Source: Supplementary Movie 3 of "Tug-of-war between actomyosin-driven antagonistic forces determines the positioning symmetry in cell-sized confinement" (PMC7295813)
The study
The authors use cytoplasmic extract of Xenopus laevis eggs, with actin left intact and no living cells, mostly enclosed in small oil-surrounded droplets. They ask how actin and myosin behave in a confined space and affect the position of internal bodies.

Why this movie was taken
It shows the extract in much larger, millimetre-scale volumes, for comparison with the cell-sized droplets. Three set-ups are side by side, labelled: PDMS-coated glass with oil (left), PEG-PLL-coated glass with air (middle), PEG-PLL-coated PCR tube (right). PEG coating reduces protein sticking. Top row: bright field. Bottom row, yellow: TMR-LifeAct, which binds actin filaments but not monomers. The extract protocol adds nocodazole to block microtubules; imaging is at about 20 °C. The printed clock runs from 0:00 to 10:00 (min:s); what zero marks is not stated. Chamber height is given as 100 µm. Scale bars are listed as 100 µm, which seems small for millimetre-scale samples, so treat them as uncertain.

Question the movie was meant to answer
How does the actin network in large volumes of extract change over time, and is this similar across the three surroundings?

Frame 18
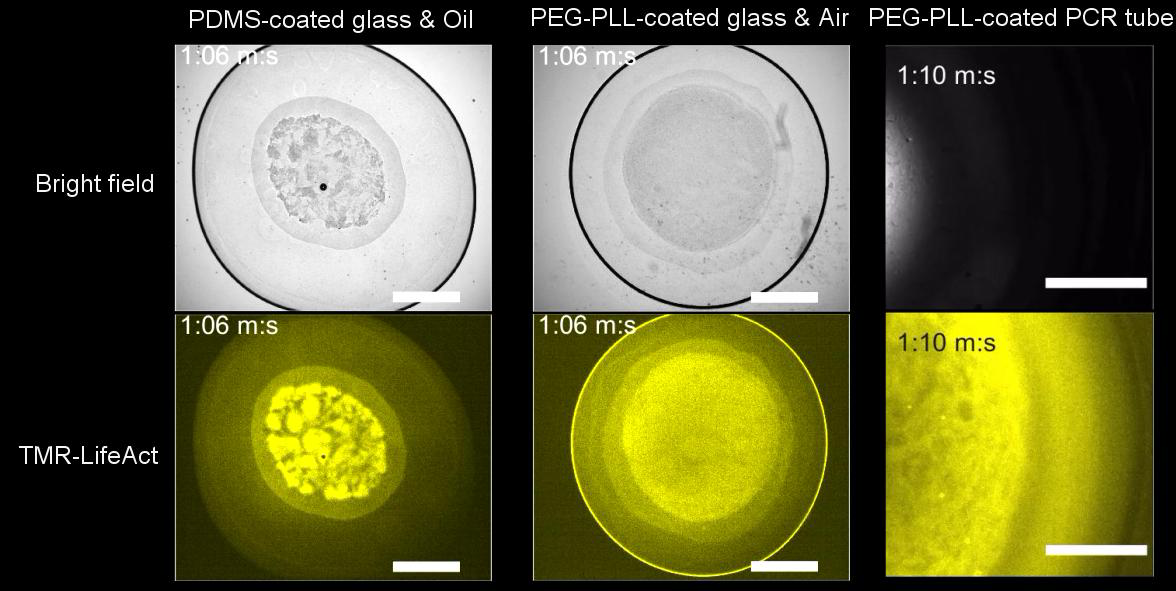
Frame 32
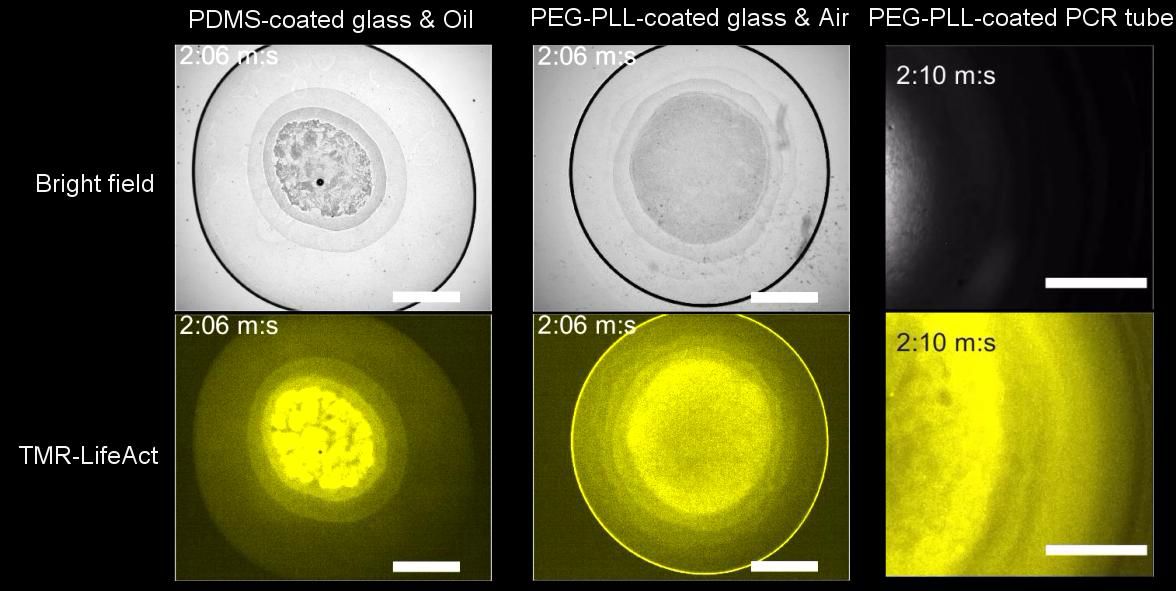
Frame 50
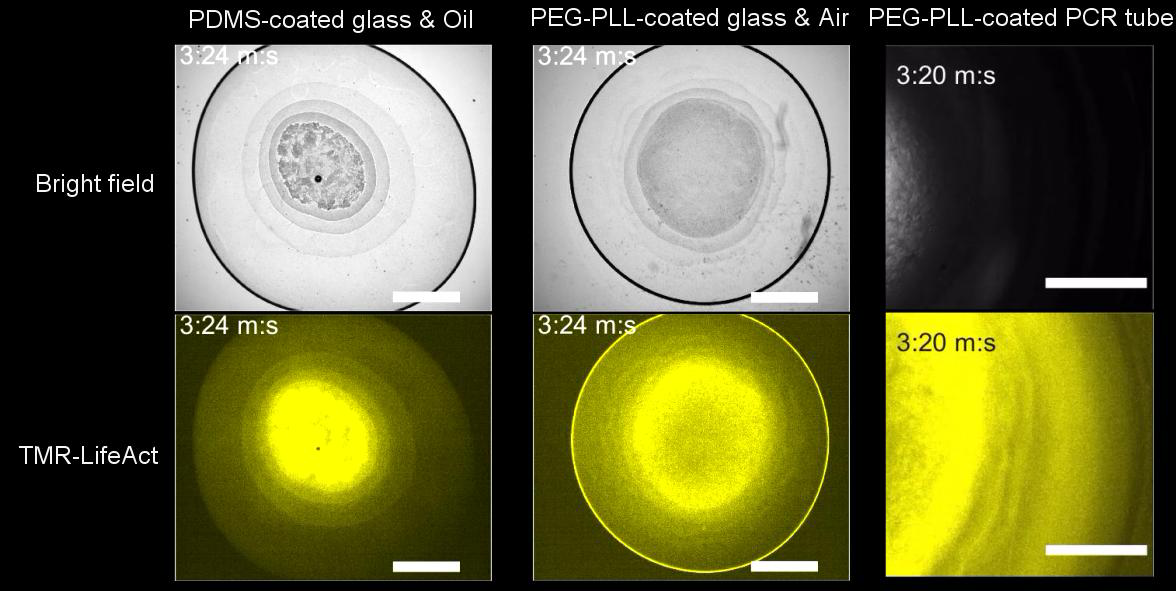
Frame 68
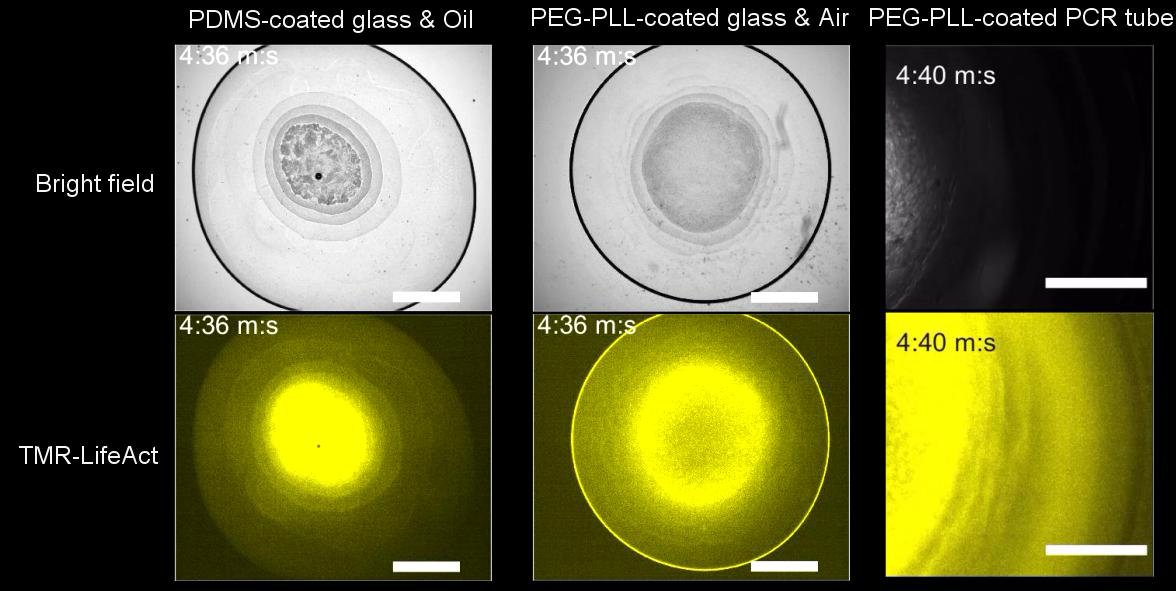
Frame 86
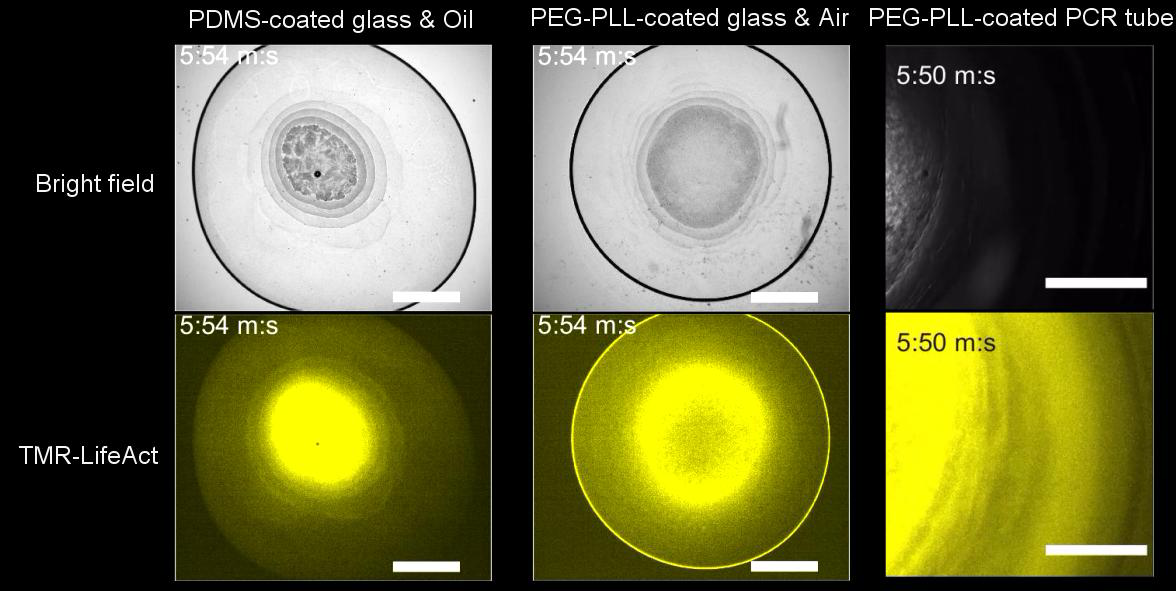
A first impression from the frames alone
The old core contracts in pulses timed to the arrival of each new network. Seen: the core nearly stalls around 1:06, then shrinks fast again near 1:36, and gives weaker pulses near 3:12 and 4:54. Each pulse follows a front leaving the sample edge by roughly 30-50 s, which is about when that front closes in and slows. Simple crowding of one contracting gel predicts smooth slowing. Inference: the new sheet crosslinks to the older gel and squeezes or pulls it, or the whole extract contracts in bursts that both regions report. The lag between edge and core favours mechanical transmission but does not prove it. The tube gel shows a similar second speed-up near 1:40-2:10.

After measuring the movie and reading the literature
Old actin core contracts again with each front
In one millimetre-sized drop of frog egg extract, the already contracted centre of the actin gel nearly stopped and then shrank faster again each time a new front set off from the drop's edge, and it sped up before that front reached it.

No cut or local inhibition was done at this scale, so what causes the pulses is untested. What follows is timing in one oil sample, with weaker support elsewhere.

The extract's actin gel contracts inward, and new gel then assembles in the margin left behind. The first reader saw that the old core restarts repeatedly and proposed that each restart comes from the arrival of the next network.

The pulses are real. I removed repeated frames and followed bright-field texture, because LifeAct saturates, with a flow measurement that recovers imposed shrinkage. Core contraction peaks five times, at 24, 102, 192, 294 and about 390 s (77 down to 10 % per min), separated by troughs of 7-9 % per min, with scatter near 0.2. Raw kymographs show the steps. Air and tube gels each show two speed-ups, outside the core or without front timing. One of two control droplets pulses clearly with its waves.

The reader's 30-50 s delay from edge to core peak holds. But the core begins speeding up well before arrival: in three of three tracked pulses and all three sectors, the front is still mid-gap when the core reaches half-speed. It is then 50-70 px outside the bright core in pulse 2, though only 25-40 px outside the previous layer. Contraction is near-proportional to radius in the second pulse, and the core is stiffer later.

I prefer a continuous gel, held while it reaches the boundary and contracting as a whole once free. The authors describe large-drop contraction as global and almost homogeneous. Several measurements do not fit neatly: the front moves off 9-15 s before the first core minimum; the boundary is not visibly tugged; core sectors agree within 2 s in pulse 2 but only 6 and 16 s later; the outermost bands rise after the core; and the core shifts sideways at onset. A size-dependent oscillation of contractility throughout the extract would fit nearly as well. The droplet, where the peak coincides with arrival, cannot decide, and the phalloidin movie was too noisy to serve as a control.

The nearest opened paper is the source itself, whose Supplementary Fig. 2 measures only one front and a saturated kymograph. Purified sheets contract once, inward from a free edge; boundary control of active gels is established, as is transient anchoring in extract droplets. The original bulk-extract paper could not be opened. What is left as new is modest: a measured stall and re-contraction of old gel, timed to front departure more closely than to arrival.

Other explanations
1. Whole-extract contractility oscillation, with fronts as one read-out: about 25%. For: core and outer gel rise together, core rises before r 90-120. Against: spacing differs between samples (about 90-100 s oil, about 75 s air, about 45 s droplet), but a size-dependent oscillator is not excluded. Kinematics cannot separate this from fast mechanical transmission.
2. The new sheet crosslinks to and squeezes or pulls the older gel on arrival (the reader's form): about 12%. Against: half-rise precedes arrival in 9 of 9 pulse-sector pairs. For: core peak rate does fall when the front slows at r 90-101, and the front is only 25-40 px from the previous layer at half-rise. Pulling through an already continuous gel belongs to the preferred reading.
3. Stress diffusing slowly inward from the free edge, as in purified sheets: 3%. No steady inward delay, at 6 s sampling and a 12 s flow step, so lags under about 6 s are unresolved.
4. Artefact (repeats, drift, focus, saturation, display): 2%. Repeats removed, translation fitted out, flow validated, steps visible in raw kymographs.
In the small droplet the front crosses from r 139 to 90 px in 12 s (66-78 s), core rising at 66-69 s and peaking at 78 s, which coincides with arrival; it cannot distinguish departure from arrival.

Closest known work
Nearest opened: PMC7295813 (source): global, almost homogeneous, periodic bulk contraction of this sample. Left as new: measured stall and re-contraction of the old core, and its timing relative to the front.
PMC6018151 (opened): purified sheets contract once, starting at the free edge and moving inward; here contraction repeats, without steady inward delay.
PMC5067607 (opened): boundary force balance steers active-gel contraction, strain reaches deep into inactive network; no turnover or cycles.
PMC7173961 (opened): transient anchoring and detachment of extract networks reverses force on the aggregate; concerns position, not compaction.
PMC13639344 (opened): review; droplet waves and bridges, no core pulses in passages read.
PMC3104037, Field et al. 2011 (could not be opened): the original bulk gelation-contraction report as cited; may already show this.

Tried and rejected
LifeAct threshold area as a core measure: fails because the core brightens and saturates, and its apparent rates do not follow the flow result cleanly. Air core strain: too little texture. Boundary tug: sought, not found. Core sideways motion as a direction test: inconclusive. Outward motion of 1-2 px/min at r 100-116 just before fronts: possible flow noise, not claimed. Phalloidin and Movie 6 core traces: too noisy to count for or against. Laser-cut Movie 4: 10 s sampling and a small saturated core, not measured. An earlier draft of this report gave sector synchrony from pulse 2 alone and a front distance of 60 px or more; both are corrected here.

